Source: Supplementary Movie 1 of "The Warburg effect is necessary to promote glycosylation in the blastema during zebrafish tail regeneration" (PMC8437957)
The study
The authors cut through the posterior trunk (tail) of zebrafish larvae at 3 days post-fertilization, follow regrowth of the tail, and test what glucose metabolism does in it.

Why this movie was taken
It is part of the basic description of the tail amputation model, with no drug treatment mentioned. The fish is double transgenic, Tg(col8a1a:GFP; col9a2:mCherry): GFP (green) is expressed in the vacuolated cells of the notochord and mCherry (apparently shown in magenta) in the surrounding sheath cells. The larva is anaesthetised, embedded in low-melt agarose and imaged by spinning disc confocal; the sequence was bleach corrected. Left panel: both colours merged with what looks like a transmitted-light image; right panel: magenta alone. The printed clock runs from 0 to 720 min over 145 frames, so about 5 min per frame if evenly spaced. The delay between the cut and 0 min is not stated. Scale bar 100 µm.

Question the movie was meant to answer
After tail amputation, where are the vacuolated and sheath cells of the notochord near the cut, and does their arrangement change over time?

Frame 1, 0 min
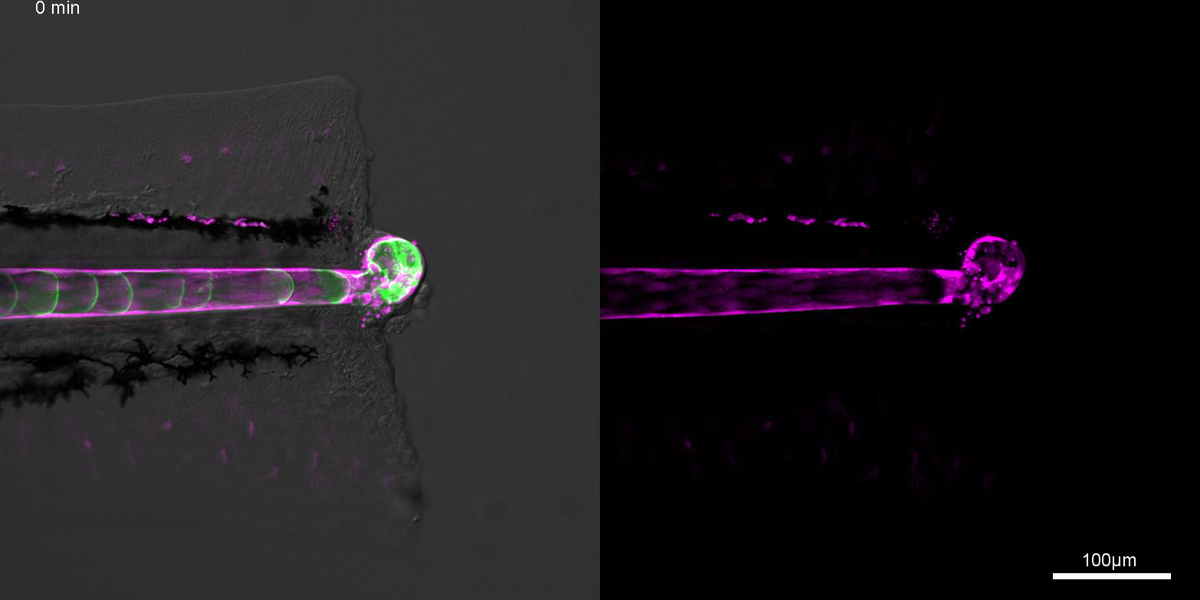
The notochord is the larva's axial rod, a pressurised hydrostat: large vacuolated cells swell inside a tube of epithelial sheath cells, which sit within a tough extracellular matrix that resists the swelling and gives stiffness. Here col8a1a:GFP marks the vacuolated cells and col9a2:mCherry the sheath cells, with fin fold and pigment cells above and below. Amputation opens this tube, and the movie asks where each cell type goes and whether the two reorganise at the stump.

The rod has already lost contents through its open end. A GFP-rich mass about 50 µm across, rimmed and patched with mCherry, bulges beyond the cut edge of the fin fold, so both cell types have left the tube. Other work describes such a notochord bead after tail cutting; release of internal pressure probably drove it, though the delay since the cut is unknown. Behind it the cord tapers to a neck where mCherry-positive sheath material is broken into rounded clumps and small particles, probably damaged cells or debris. Further forward the architecture survives: continuous sheath flanks a single row of vacuolated cells, whose GFP-lined boundaries mostly bow toward the cut, as expected if pressure is lower there. The mCherry-channel flecks along the dorsal pigment stripe are probably pigment-cell autofluorescence rather than sheath cells.

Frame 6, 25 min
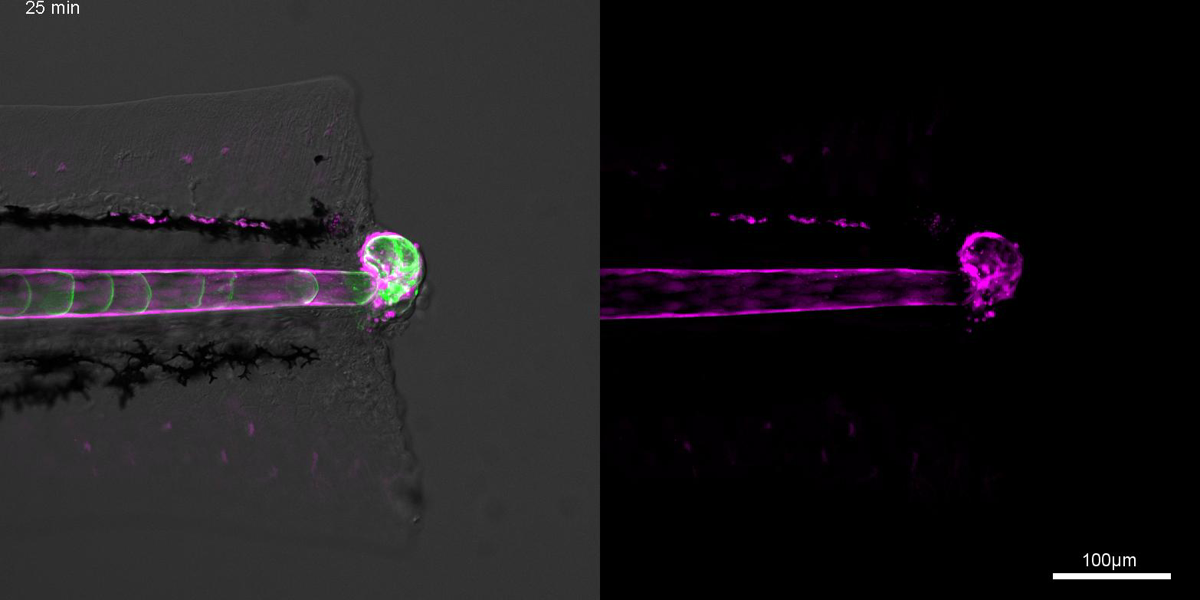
The notochord is still pushing its contents toward the wound. The whole row of vacuolated cells slides steadily toward the cut, about 15 µm for the GFP-lined boundaries farther forward and just over 20 µm for the last cell, so the row also stretches slightly near the opening. Fin edge and pigment stripes stay put, so this is movement along the rod rather than drift of the tail.

The last vacuolated cell advances, rounded end first, into the former neck and drives the mCherry-rich plug ahead of it into the base of the bead. That sheath-derived material therefore moved largely as one mass and was not just the debris I suggested, although loose particles remain ventrally. The bead gains mCherry signal at its base without clearly enlarging, so incoming material is probably packing in.

Residual turgor could drive this. Other work on excised larval tails instead proposes that the trunk contracts along its length and squeezes passive notochord cells out of the open tube (PMC6167316); the movie cannot separate the two.

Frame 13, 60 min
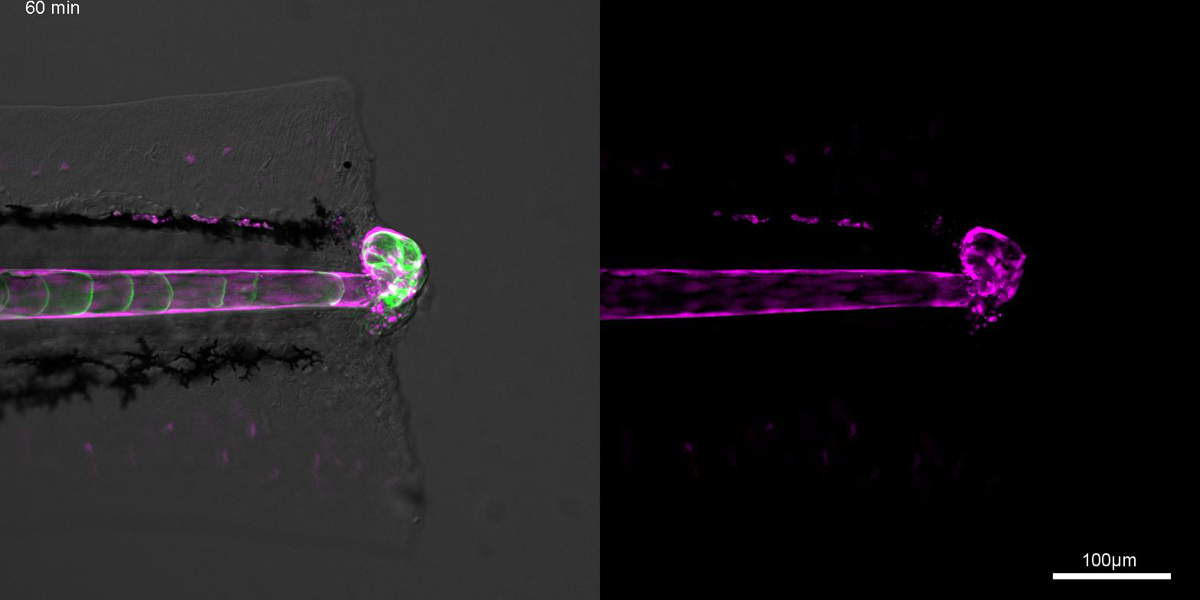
The vacuolated-cell row is still moving out toward the wound, but more slowly. The GFP-lined boundaries advance about 15 µm farther forward and just over 20 µm nearest the cut in 35 minutes, distances similar to the previous 25. That gradient keeps stretching the row near its open end.

The column's end has also changed. The vacuolated cell that had pushed into the neck is no longer distinct; it probably emptied or collapsed, or was squeezed into the bead. Diffuse mCherry appears in its place by 30 min, and by 60 min a sheath-rich segment about 25 µm long separates the next GFP-lined boundary from the bead. Sheath cells may be closing in around the collapsing cell, though surviving sheath bunching up could look the same.

Inside the bead, GFP-lined compartments stand out between mCherry-positive partitions, so expelled cells of both types are rearranging or intermixing. The bead lengthens along the dorsoventral axis by several micrometres without widening, its profile gaining roughly 15%, so the material pushed out of the tube is now visibly adding to it.

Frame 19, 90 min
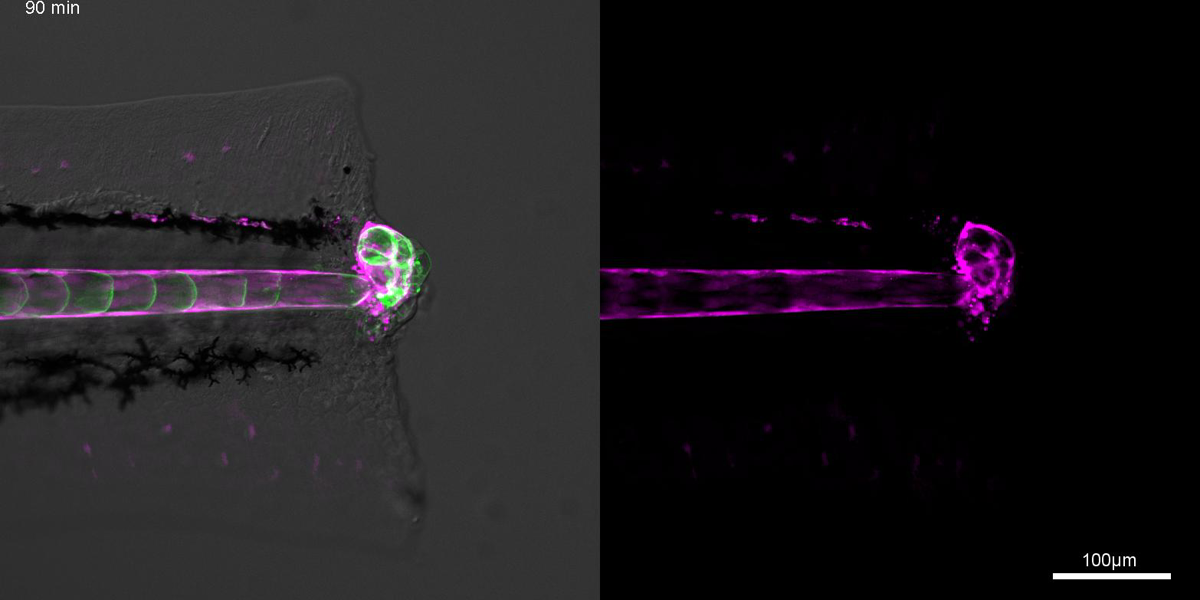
The notochord's outflow speeds up, and the surge coincides with the leading vacuolated cell giving way. Vacuolated-cell boundaries move about 17–20 µm toward the cut in 30 minutes. The flow peaks between 75 and 80 min, when most of the row jumps 4–5 µm in five minutes, then eases back. The column slides almost as a unit, with little stretching near the opening.

That cell presses its rounded front toward the bead, squeezing the mCherry-rich material ahead of it, until the front stops being a complete arc between 75 and 80 min and only its ventral part stays sharp. In the same step a thin GFP-lined bubble appears outside the distal rim of the bead. The front cell, or a cell already in the bead, probably ruptured and relieved the resistance, although five-minute sampling cannot show which came first. The sheath-rich segment merges with the bead's base, so it behaved as a moving plug, not the stable seal I suggested.

The bead keeps lengthening dorsally while its distal mCherry outline smooths and draws in by several micrometres around clearer rounded compartments. Expelled sheath cells are probably adhering to vacuolated cells; rotation or passive packing could look similar.

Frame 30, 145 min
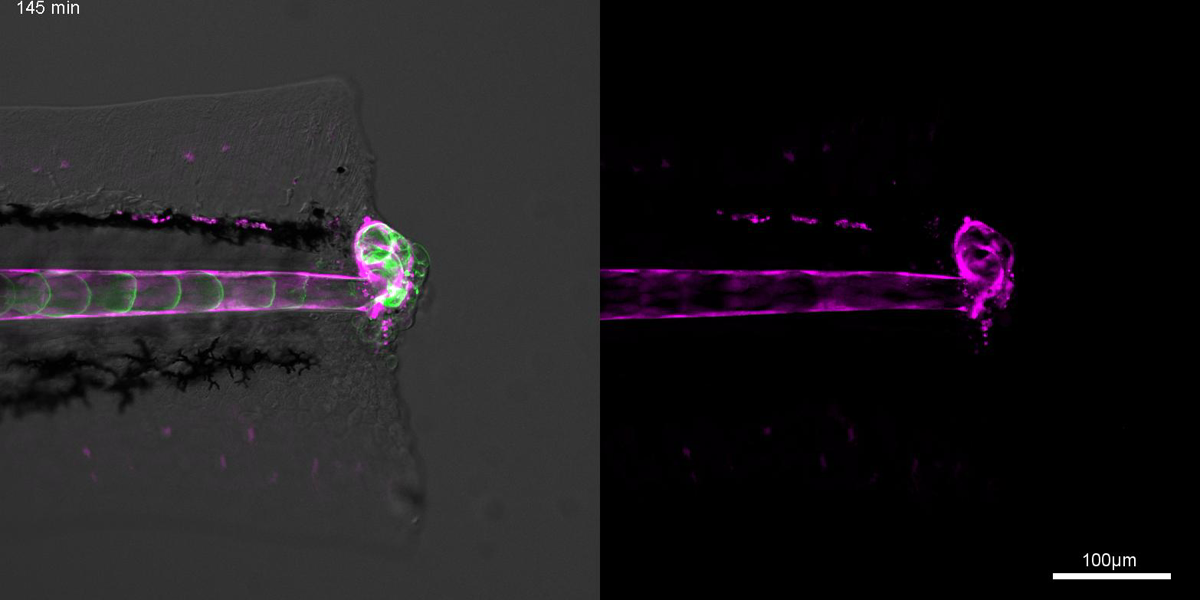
The notochord keeps extruding, but the flow is losing speed. The GFP-lined vacuolated-cell boundaries move about 18–25 µm toward the cut in 55 minutes, roughly two-thirds of the previous rate, with most of the slowing after about 110 min. The boundaries nearest the opening again move slightly farther, so the row is stretching a little. Falling turgor, weakening contraction or resistance from the packed bead could each explain this.

At the neck, the remaining ventral part of the leading vacuolated cell's front loses its clear outline, and mCherry-positive fragments appear inside the tube beside it. The cell is probably collapsing or being squeezed out, as its predecessor may have been.

The bead stays about the same size while remodelling inside. Its mCherry-lined compartments shift until one large oval dominates, and mCherry gathers into a dense base on the ventral side. This fits expelled sheath cells packing around vacuolated cells, though rotation remains possible. The fin edge has not visibly advanced, so this is still rearrangement of existing tissue rather than visible regrowth.

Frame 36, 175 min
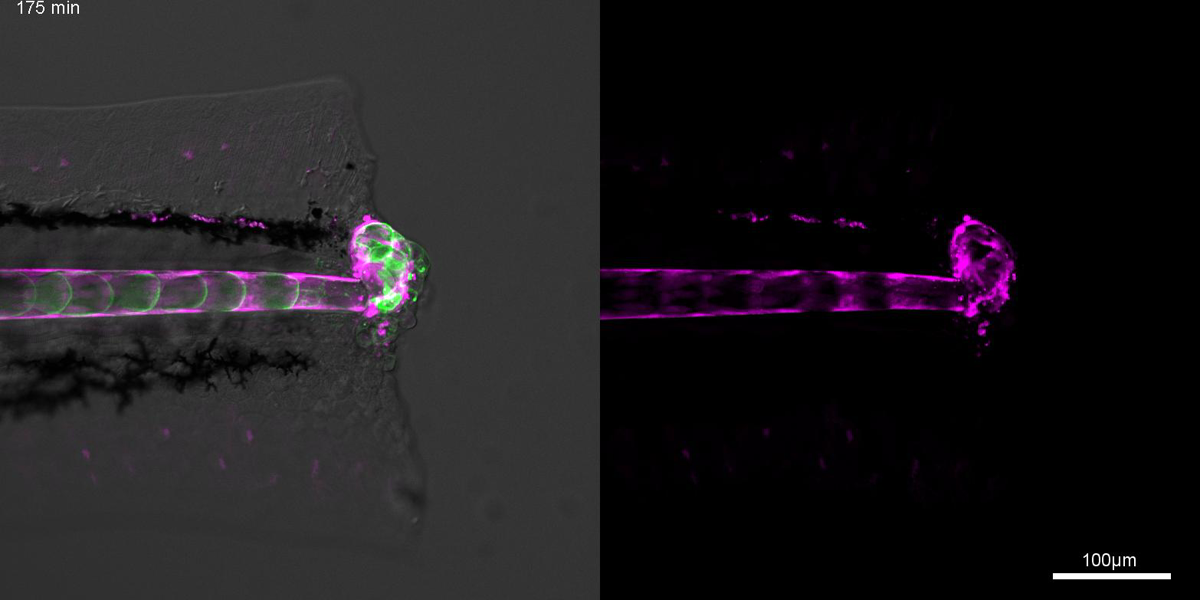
The notochord's outflow restarts abruptly, so the slowing I noted by 145 min was a temporary hold-up rather than a steady loss of drive. Most of the row jumps about 4–5 µm toward the cut between 150 and 155 min, roughly double any step of the previous half hour, then keeps going at about 0.6 µm/min. GFP-lined boundaries cover about 18–22 µm in 30 minutes, while pigment and fin tissue stay put.

In the same five minutes the thin GFP-lined membrane in front of the first intact vacuolated cell kinks and tilts, then crumples to a faint remnant by 175 min. The leading cell ahead of it probably failed suddenly and freed the column, though a burst of contraction could have come first. An mCherry-rich segment about 50 µm long now lies between the intact cell and the bead, shortening as that cell advances. Behind it, mCherry-bright and mCherry-poor zones become distinct in the same step and then travel with the column, so some sheath material is probably carried along, thinned over bulging cells and thicker between them.

The bead rises a little dorsally, and its dominant oval becomes irregular and crossed by mCherry. Expelled cells are probably being compressed or infiltrated by sheath cells. The fin edge has not advanced.

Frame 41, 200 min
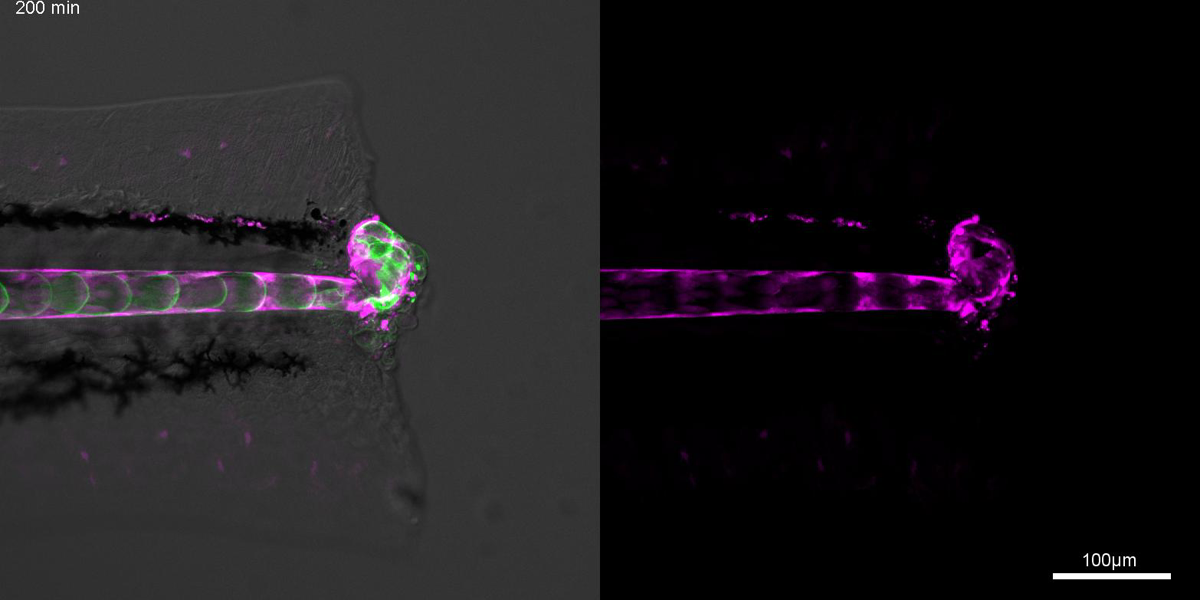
The notochord keeps extruding at a steady pace: vacuolated-cell boundaries move about 13–17 µm toward the cut in 25 minutes, close to the recovered rate, with no added stretching toward the opening. Zones rich and poor in mCherry travel with them, along both flanks of the rod as well as across it, which strengthens the view that some sheath material is carried out with the vacuolated cells rather than staying behind as a fixed tube wall.

The mCherry-rich segment between the last clear vacuolated-cell boundary and the bead shortens from about 50 to 35 µm, and an mCherry-bright clump builds at the bead's ventral base, so the plug is again being fed into the bead. The crumpled, irregular GFP outline inside this segment is carried toward the bead with it, so the membrane of the failed cell persists as a collapsed remnant rather than vanishing.

The bead does not visibly enlarge and its compartments shift only slightly, probably because material is packing at its base. The fin edge has not advanced.

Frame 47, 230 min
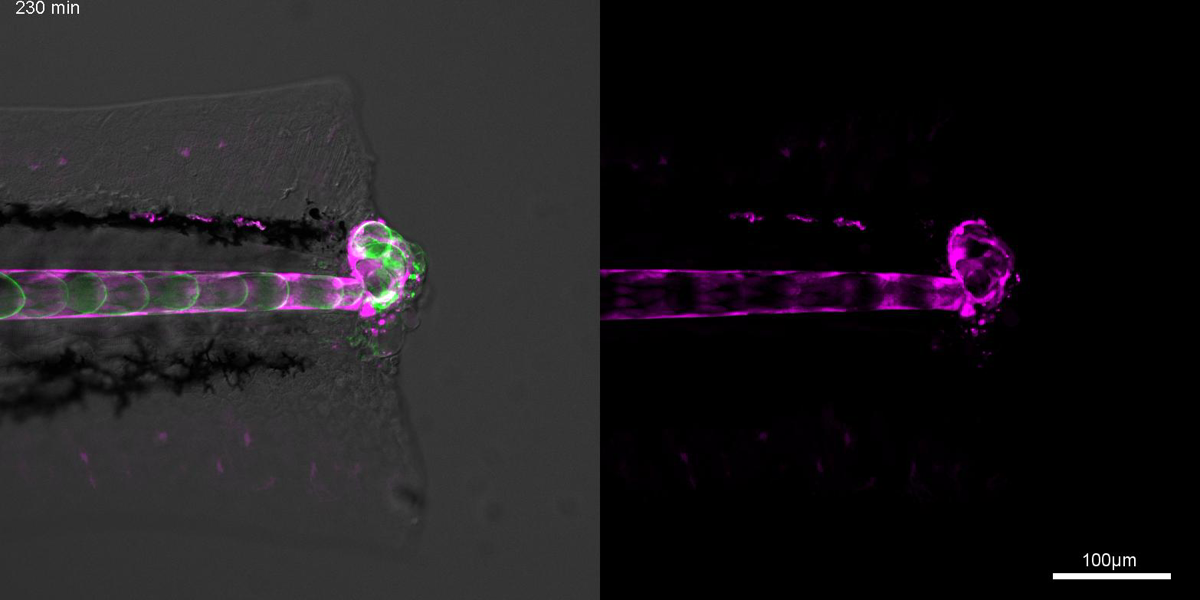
The notochord is still extruding, and the stretching near its opening has returned. Vacuolated-cell boundaries farther forward advance about 13–16 µm in 30 minutes, while the last distinct GFP-lined boundary and its mCherry-bright zone move about 20 µm. The whole row is therefore moving slightly more slowly, but its end is still being drawn or squeezed out faster than the rest.

The mCherry-rich plug is pressed into the bead's base. The leading cell's front has become hard to separate from it, so this cell may be starting to collapse as earlier ones probably did.

The bead stays about the same size but reorganises: by 230 min its crumpled interior resolves into rounded compartments with clearer mCherry rims. This weakens my idea of lasting compression at 175 min and favours repeated repacking, with sheath cells probably lining the compartments, though rotation could contribute.

Below the bead, a clear, rounded swelling 30–40 µm across bulges at the fin edge between about 215 and 230 min, seen in transmitted light, with GFP-positive scraps and mCherry-positive fragments in and beside it. It is probably fluid trapped beneath the wound epidermis, perhaps released from ruptured vacuolated cells; the scraps are probably their membranes and shed debris.

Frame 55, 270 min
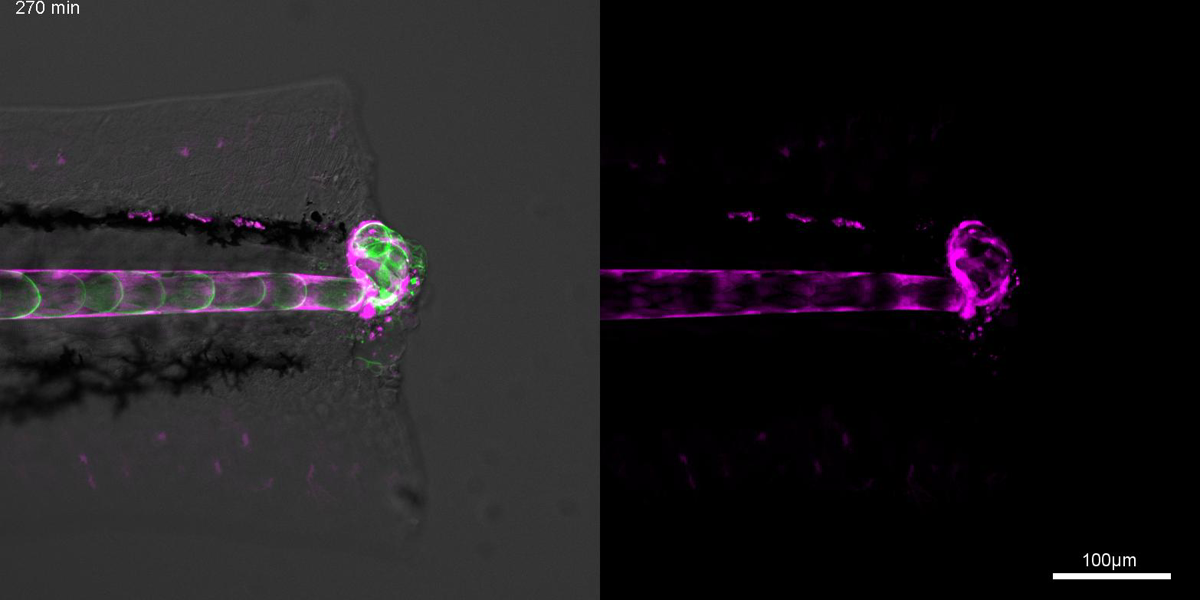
The notochord keeps extruding, but more slowly and almost as one unit. Vacuolated-cell boundaries move about 13–17 µm toward the cut in 40 minutes, roughly two-thirds of the recent rate, with no clear extra stretching near the opening. Since an earlier slowdown reversed, this need not mean the drive is running out.

The mCherry-rich plug is mostly taken up into the bead's base. The leading vacuolated cell now persists as an mCherry-poor body pressed against the bead, with mCherry-bright sheath material behind it, so my suggestion that it was starting to collapse looks premature.

In the bead, the rounded compartment near the base loses its distinct ring by about 250 min, while mCherry thickens into a nearly continuous band along the trunk-facing side and ventral base. Sheath cells are probably being packed there by the advancing column, though active gathering is possible. The clear swelling below the bead grows to roughly 45 µm, and the GFP-positive scraps now lie as a thin curved film along its wall, probably vacuolated-cell membrane spread over the fluid pocket. The fin edge has not otherwise advanced.

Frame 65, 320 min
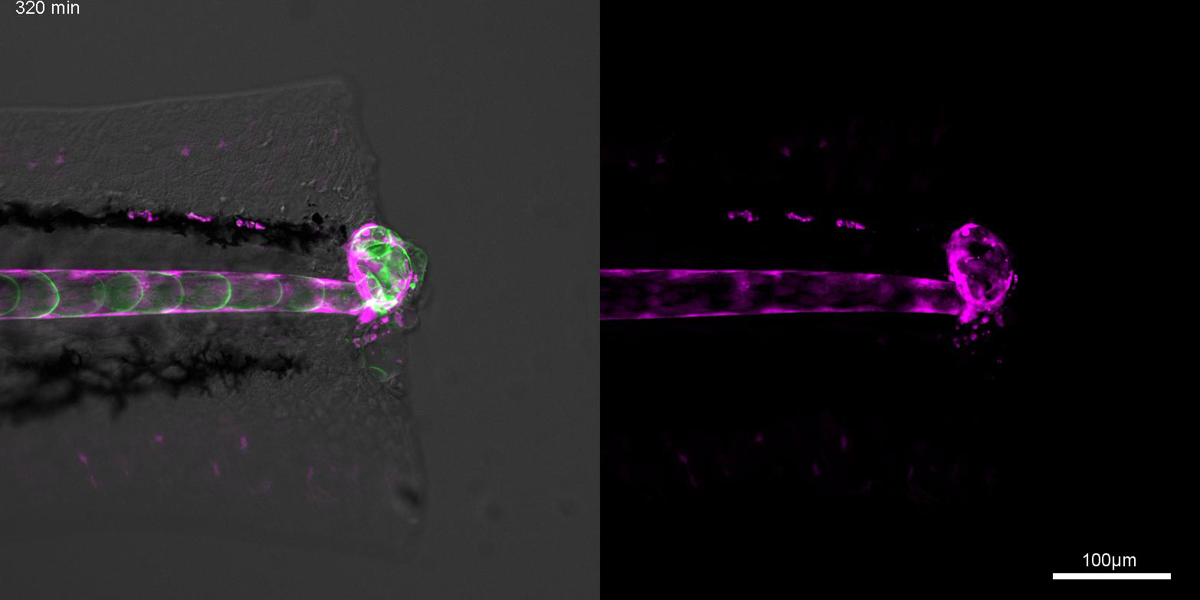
The notochord is still extruding but has slowed further. Vacuolated-cell boundaries advance only about 13–16 µm in 50 minutes, slightly slower than before, with no consistent stretching toward the opening. The bead now probably offers more resistance, or the drive is weakening. In keeping with resistance, the leading mCherry-poor cell shortens from roughly 40 to 30 µm as the boundary and mCherry-bright sheath zone behind it close on the bead. It could be compressing, emptying or entering the bead's base.

The bead stays about the same size, while its large mCherry-poor spaces break into smaller compartments with bright mCherry spots, and mCherry outlines more of its distal side. Sheath cells are probably spreading around and between expelled vacuolated cells, although repacking or sheath-cell fragmentation could look similar. Weakly GFP-positive material beyond this rim takes on a smoother, angular outline, perhaps as membrane from a damaged vacuolated cell.

More mCherry-positive particles collect below the bead's base, consistent with continued shedding. The fin edge has not advanced.

